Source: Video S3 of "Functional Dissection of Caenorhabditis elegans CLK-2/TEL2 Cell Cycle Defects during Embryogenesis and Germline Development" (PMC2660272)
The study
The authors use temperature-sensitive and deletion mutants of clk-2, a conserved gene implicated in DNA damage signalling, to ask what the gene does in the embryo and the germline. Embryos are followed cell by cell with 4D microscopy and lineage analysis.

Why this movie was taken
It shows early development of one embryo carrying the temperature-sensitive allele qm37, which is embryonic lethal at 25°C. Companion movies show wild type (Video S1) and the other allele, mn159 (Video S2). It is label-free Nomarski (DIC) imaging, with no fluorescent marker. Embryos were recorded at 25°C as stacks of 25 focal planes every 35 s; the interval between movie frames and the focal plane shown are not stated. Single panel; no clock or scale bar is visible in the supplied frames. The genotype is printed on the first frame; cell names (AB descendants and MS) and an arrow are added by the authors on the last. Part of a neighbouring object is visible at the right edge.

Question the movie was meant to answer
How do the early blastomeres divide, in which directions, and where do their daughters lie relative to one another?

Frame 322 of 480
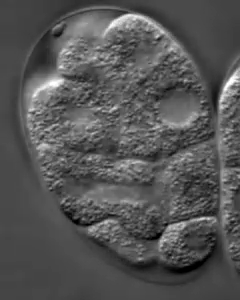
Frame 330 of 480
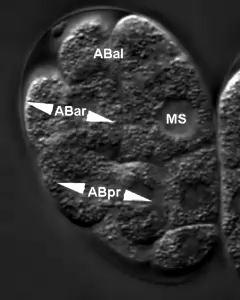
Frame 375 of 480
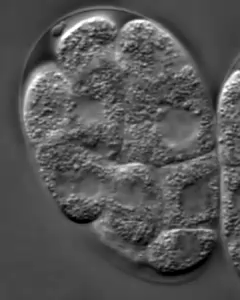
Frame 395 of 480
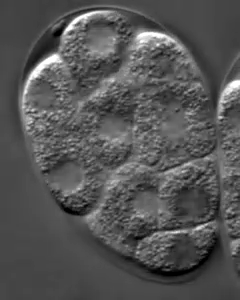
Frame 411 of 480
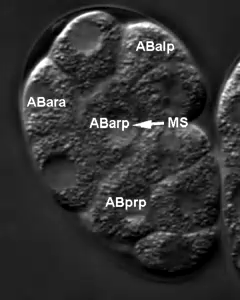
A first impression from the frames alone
ABar divides almost parallel to ABpr instead of turning its spindle. Seen: the authors' arrowheads at 330 give ABar and ABpr axes about 3° apart in this plane, against about 74° in the companion wild-type movie. By 387-395 paired nuclei re-form in each cell, on lines close to the marked axes. Known: in wild type a Wnt cue, with C as one source, sets ABar's spindle apart from the other AB granddaughters. Inference: impaired CLK-2 removes the cue, the response or the rotation. Alternatively, ABar falls back on a default set by cell shape or by its previous centrosome axis. EMS, which also uses Wnt (with a redundant MES-1/SRC-1 input), orients normally at 250-258, so the failure is selective.

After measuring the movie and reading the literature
Mutant embryo cell divides in the wrong direction
In this mutant worm embryo the cell called ABar divides nearly parallel to its neighbour instead of across it, which is the defect the source paper describes, counts in 6 of 12 such embryos and uses this movie to illustrate.

In the wild-type eight-cell embryo, ABar divides at an angle to its neighbour ABpr, so ABara comes to lie against MS. The first reader saw ABar divide almost parallel to ABpr in the qm37 embryo. That is correct for this one embryo, and the paper already reports it.

What could not be tested comes first. One focal plane gives no 3D angle, and nothing in the movies reads out Wnt signalling or C-ABar contact. The near-parallel description also does not extend to the second allele: mn159 is 18-25° off parallel. What both mutant movies share is a ventral tilt of ABar.

By the authors' arrowheads, ABar and ABpr lie 1.6° apart in qm37 and 70.9° apart in wild type. Daughter nuclei, measured separately, differ by 0.4-11° in qm37 at three time points, below 28° allowing for picking error. The wild-type pair could not be measured this way because one nucleus is out of plane. Relative to the long axis, ABar's posterior end points 50° ventrally in qm37, 55° ventrally in mn159 and 41° dorsally in wild type.

The paper supplies depth and frequency. The defect occurs in 6 of 12 qm37 and 2 of 7 mn159 embryos; affected qm37 embryos average 48±6° ventral, against 54±14° dorsal in five wild types. Figure 4 shows this same embryo and a 3D model with ABarp beside MS. The authors compare it with mom-2 and mom-5 mutants and leave the Wnt link open. A 2010 paper describes mom-5 and ced-10 embryos in nearly the reader's words.

The cause is untested. Two facts fit poorly with a simple Wnt block: many mutant embryos divide normally, and EMS lies within about 10° of the long axis here, although it fails in mom-5 and ced-10. Partial loss of function or EMS's redundant inputs could reconcile this, so the reader's claim of selectivity rests on one embryo.

I also asked whether C is simply born late. In these movies C exists for 38% of ABar's cycle in qm37, 43% in mn159 and 54% in wild type. The paper's averages, read from Figure 1B, put qm37 level with wild type at about 60% and only mn159 lower. Since qm37 is the more penetrant allele, late C is unlikely to be the main cause.

Verdict: a real defect in 1 of 1 qm37 movie, already published with counts; the proposed mechanism is reasonable but untested.

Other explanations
1. Projection artefact. Against: the paper's 4D angles differ by 102° (six qm37, five wild type), and the 3D model swaps ABara and ABarp. For: the wild-type axis clearly has depth, so the in-plane 71° is not the true angle. As an explanation of the whole defect, 2%.
2. C is born too late in ABar's cycle. For: image counts from furrow times read by eye give C the last 10/26 images in qm37 (0.38), 9/21 in mn159 (0.43) and 14/26 in wild type (0.54) (one embryo each, good to 1-2 images). Against: Figure 1B averages, read by eye, give about 0.6 in wild type, 0.6 in qm37 and 0.35 in mn159, so the more penetrant allele is normal. C-ABar contact is not visible in this plane. About 8%.
3. Default axis from cell shape or earlier centrosome axis. This describes what follows a failed cue; ABar's outline is not resolved well enough to test it. Cannot tell.
4. General sickness or slow cycle, with no specific orientation role. For: partial penetrance and slowed cycles. Against: EMS close to normal here. About 20%.
5. PIKK/mTOR loss lowering beta-catenin. TELO2 knockdown does so in human cells, and WRM-1/beta-catenin contributes to ABar orientation. Untested in this embryo; about 15%, and it overlaps with the Wnt-response explanation.

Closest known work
Nearest: PMC2660272 (source, opened): same embryo, same finding, same Wnt comparison. It does not test C, cell shape or a Wnt readout. Nothing in the observation is left as new.
PMC2814829 (opened): in mom-5 and ced-10 mutants ABar cleaves 'in parallel to ABpr since the spindle was not turned', with ABarp touching MS. Differs: other genes, and EMS also fails.
PMC4624771 (passages opened): lat-1 alters ABal, not ABar.
PMC9072907 (passages opened): TELO2 knockdown lowers beta-catenin in human cells; no spindle work in the passages read.

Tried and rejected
Nuclear pairs for wild-type ABar: not measurable, one daughter out of plane. The late-C idea: for it in 3 movies, against it in Figure 1B for qm37, so not favoured. Frozen and repeated frames were mapped and removed before counting time points. Two searches naming CLK-2 or TEL2 returned no later study of spindle orientation. The original mom-2 and mom-5 papers were not opened.

